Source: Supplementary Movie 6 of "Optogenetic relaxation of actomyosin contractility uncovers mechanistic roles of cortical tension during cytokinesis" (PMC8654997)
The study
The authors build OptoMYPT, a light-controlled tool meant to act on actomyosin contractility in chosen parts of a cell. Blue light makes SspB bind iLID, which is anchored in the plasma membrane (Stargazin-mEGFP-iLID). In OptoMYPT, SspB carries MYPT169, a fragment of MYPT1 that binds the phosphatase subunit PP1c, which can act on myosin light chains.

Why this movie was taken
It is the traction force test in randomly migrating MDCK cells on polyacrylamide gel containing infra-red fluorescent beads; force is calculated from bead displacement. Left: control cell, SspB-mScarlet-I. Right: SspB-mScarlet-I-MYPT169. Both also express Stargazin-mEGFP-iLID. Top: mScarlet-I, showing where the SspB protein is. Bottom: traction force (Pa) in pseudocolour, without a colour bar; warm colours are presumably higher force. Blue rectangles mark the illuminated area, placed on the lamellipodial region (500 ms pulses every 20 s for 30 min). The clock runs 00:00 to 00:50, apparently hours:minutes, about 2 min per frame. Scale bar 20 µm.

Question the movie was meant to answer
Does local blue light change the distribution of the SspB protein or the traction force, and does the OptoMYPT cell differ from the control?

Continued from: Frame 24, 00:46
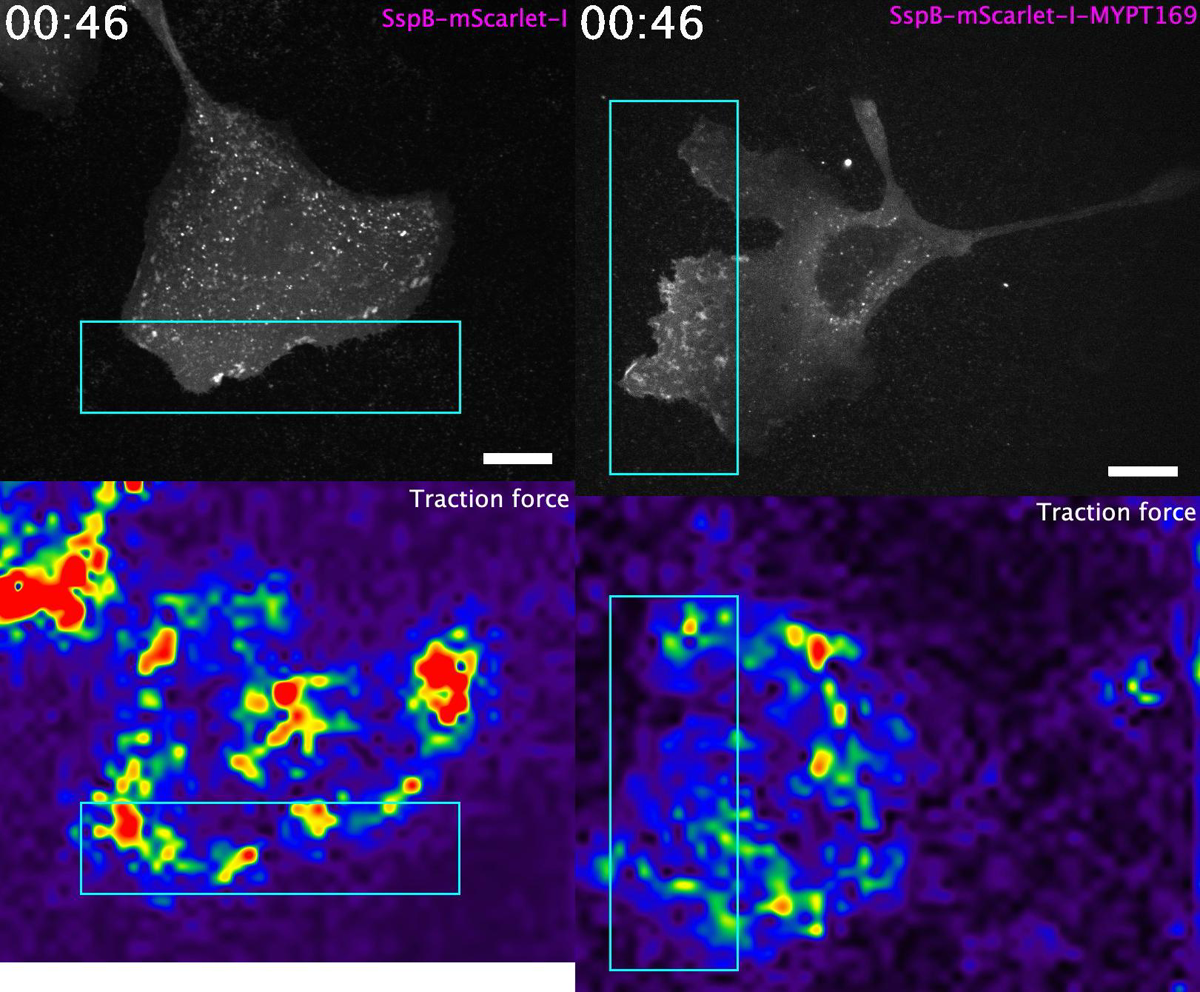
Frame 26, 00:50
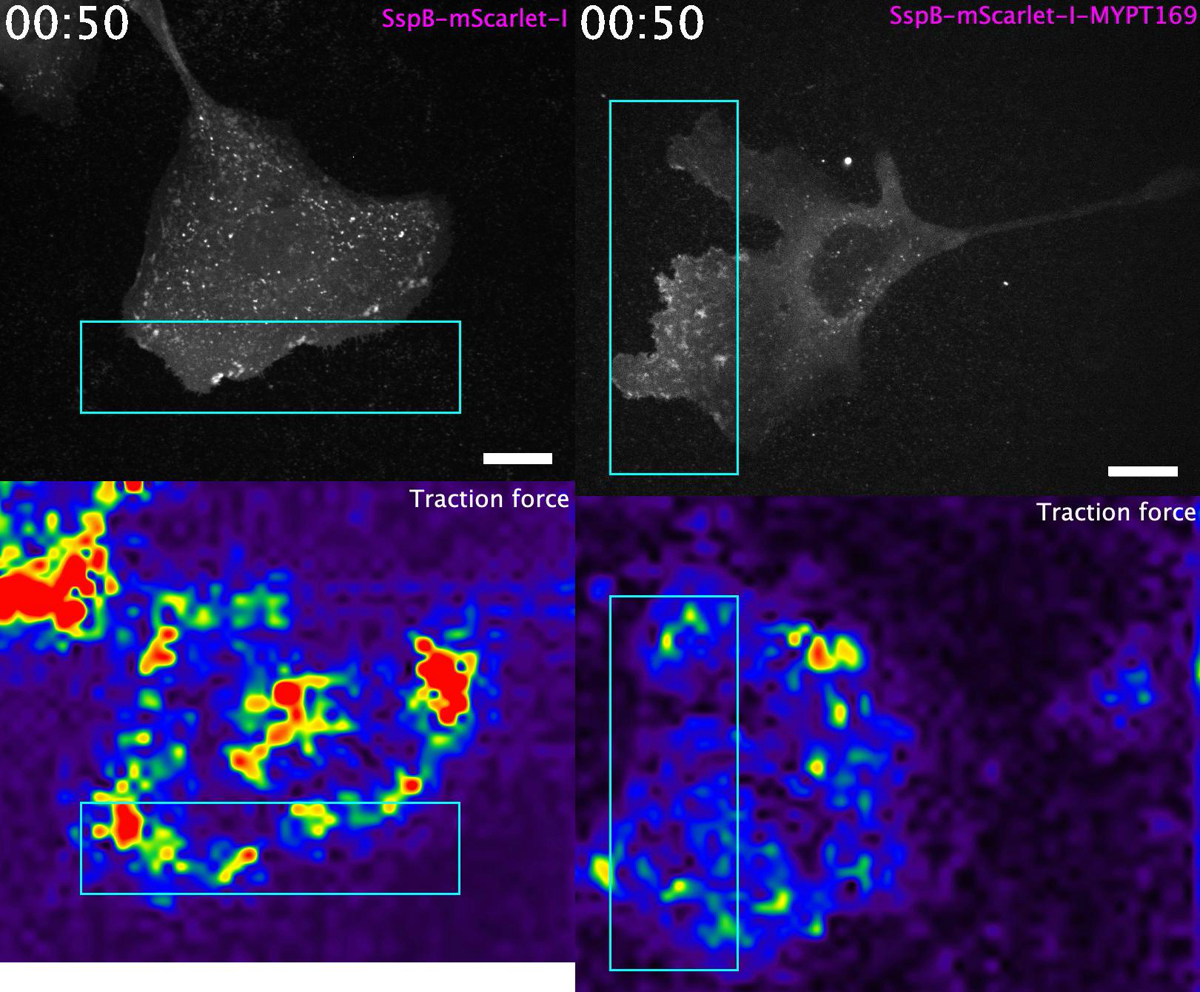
The whole OptoMYPT cell relaxes further, lit and unlit parts together. Between 00:46 and 00:50 average traction falls by about 12% of the pre-light level in both, leaving each about a quarter below where it began. The last moderate site in the lit upper lobe fades to fainter spots as the lobe edges outward, pull drops at the lower front and just behind the box, and the unlit inner side keeps one strong site at its upper end. Part of the step may be reconstruction, because the map also dims over cell-free gel. Diffusing MYPT169 could relax the unlit side, or less pull at the front may leave less to balance; when RhoA is activated locally, force changes are known to spread across cells through stress fibres (PMC5477492).

The lower tip advances by about 3 µm as its bright ruffle flattens, and traction strengthens there, probably on new adhesions; membrane recruitment thus does not abolish force everywhere. The retracting unlit process shrinks to a stub.

The control holds its lit and unlit traction sites despite the same light. In this pair, lasting weakening accompanies MYPT169 rather than SspB recruitment alone, consistent with myosin dephosphorylation, but it is spread over the cell rather than confined to the lit lamella, and one cell each cannot establish the cause.

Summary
Both cells pull on the gel through adhesions loaded by actomyosin. Blue light lets iLID capture SspB at the lit membrane; MYPT169 should bring PP1c there to dephosphorylate myosin light chain. In the dark (00:00–00:10), SspB shows no lamellar patch and traction sites persist, though the OptoMYPT lamella loses some strong sites. With the box on from 00:12, both cells recruit SspB to the lit lamella by 00:14. The OptoMYPT cell first pulls abruptly harder, in lit and unlit parts alike, and returns to about its pre-light level by 00:22. The lit lamella recovers a little by 00:30, then weakens by 00:38 while the unlit part holds; after a plateau, both fall by 00:50 to about a quarter below their pre-light averages. The lit front ruffles from 00:26, its upper lobe and lower tip advance, a thin sheet spreads at the unlit trailing margin, and an unlit process retracts from about 00:30. The control loses force along one part of the box edge yet keeps its other lit and unlit sites and ends about as contractile as it began, or slightly more. A decline in myosin activity fits the OptoMYPT cell, but neither PP1c nor phosphorylation is seen.

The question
Partly. Light clearly changes SspB distribution: between 00:10 and 00:14 the lit lamella nearly doubles in both cells while the cell centre dims, and enrichment over the adjoining lamella then persists to the end in both. Traction also differs between cells: the OptoMYPT cell ends with roughly half its pre-light area of strong pull, and the control with slightly more than before. But the loss is not clearly local. Average traction falls about equally in lit and unlit parts by 00:50, and only strong sites are lost more in the lit lamella, where they were already declining in the dark. The control's own loss along the box edge is as large. With one cell each, no colour bar and no dark recovery period, the movie is compatible with relaxation by MYPT169 but cannot establish its size, confinement or mechanism.

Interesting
First, the OptoMYPT cell pulls harder throughout as the light comes on (00:12–00:14), opposite to the expected effect. The jump is clear and the control lacks one at that time; its cause is unknown, and the authors' reply to reviewers says it was not reproducible in their other cells. Lit cells with a PP1c-binding mutant of MYPT169 and beads sampled every few seconds would test it.

Second, the lit lower tip of the OptoMYPT cell advances while strengthening its pull (00:46–00:50). New adhesions may load despite recruited MYPT169, through remaining myosin or actin flow. The local force gain is fairly clear, though reconstruction is less reliable at edges; the cause is a guess. Imaging paxillin and phosphorylated light chain would test it.

Third, the lit OptoMYPT lamella ruffles from 00:26, without comparable ruffling in the control. Blocking myosin II turns attached lamellipodia into loose ruffles in fibroblasts (PMC3396643), so reduced contractility may leave protruding membrane poorly anchored here. The ruffling is clear, its cause uncertain, since average traction in the lit lamella was then near its pre-light level. Actin and adhesion markers in repeated cells would help.

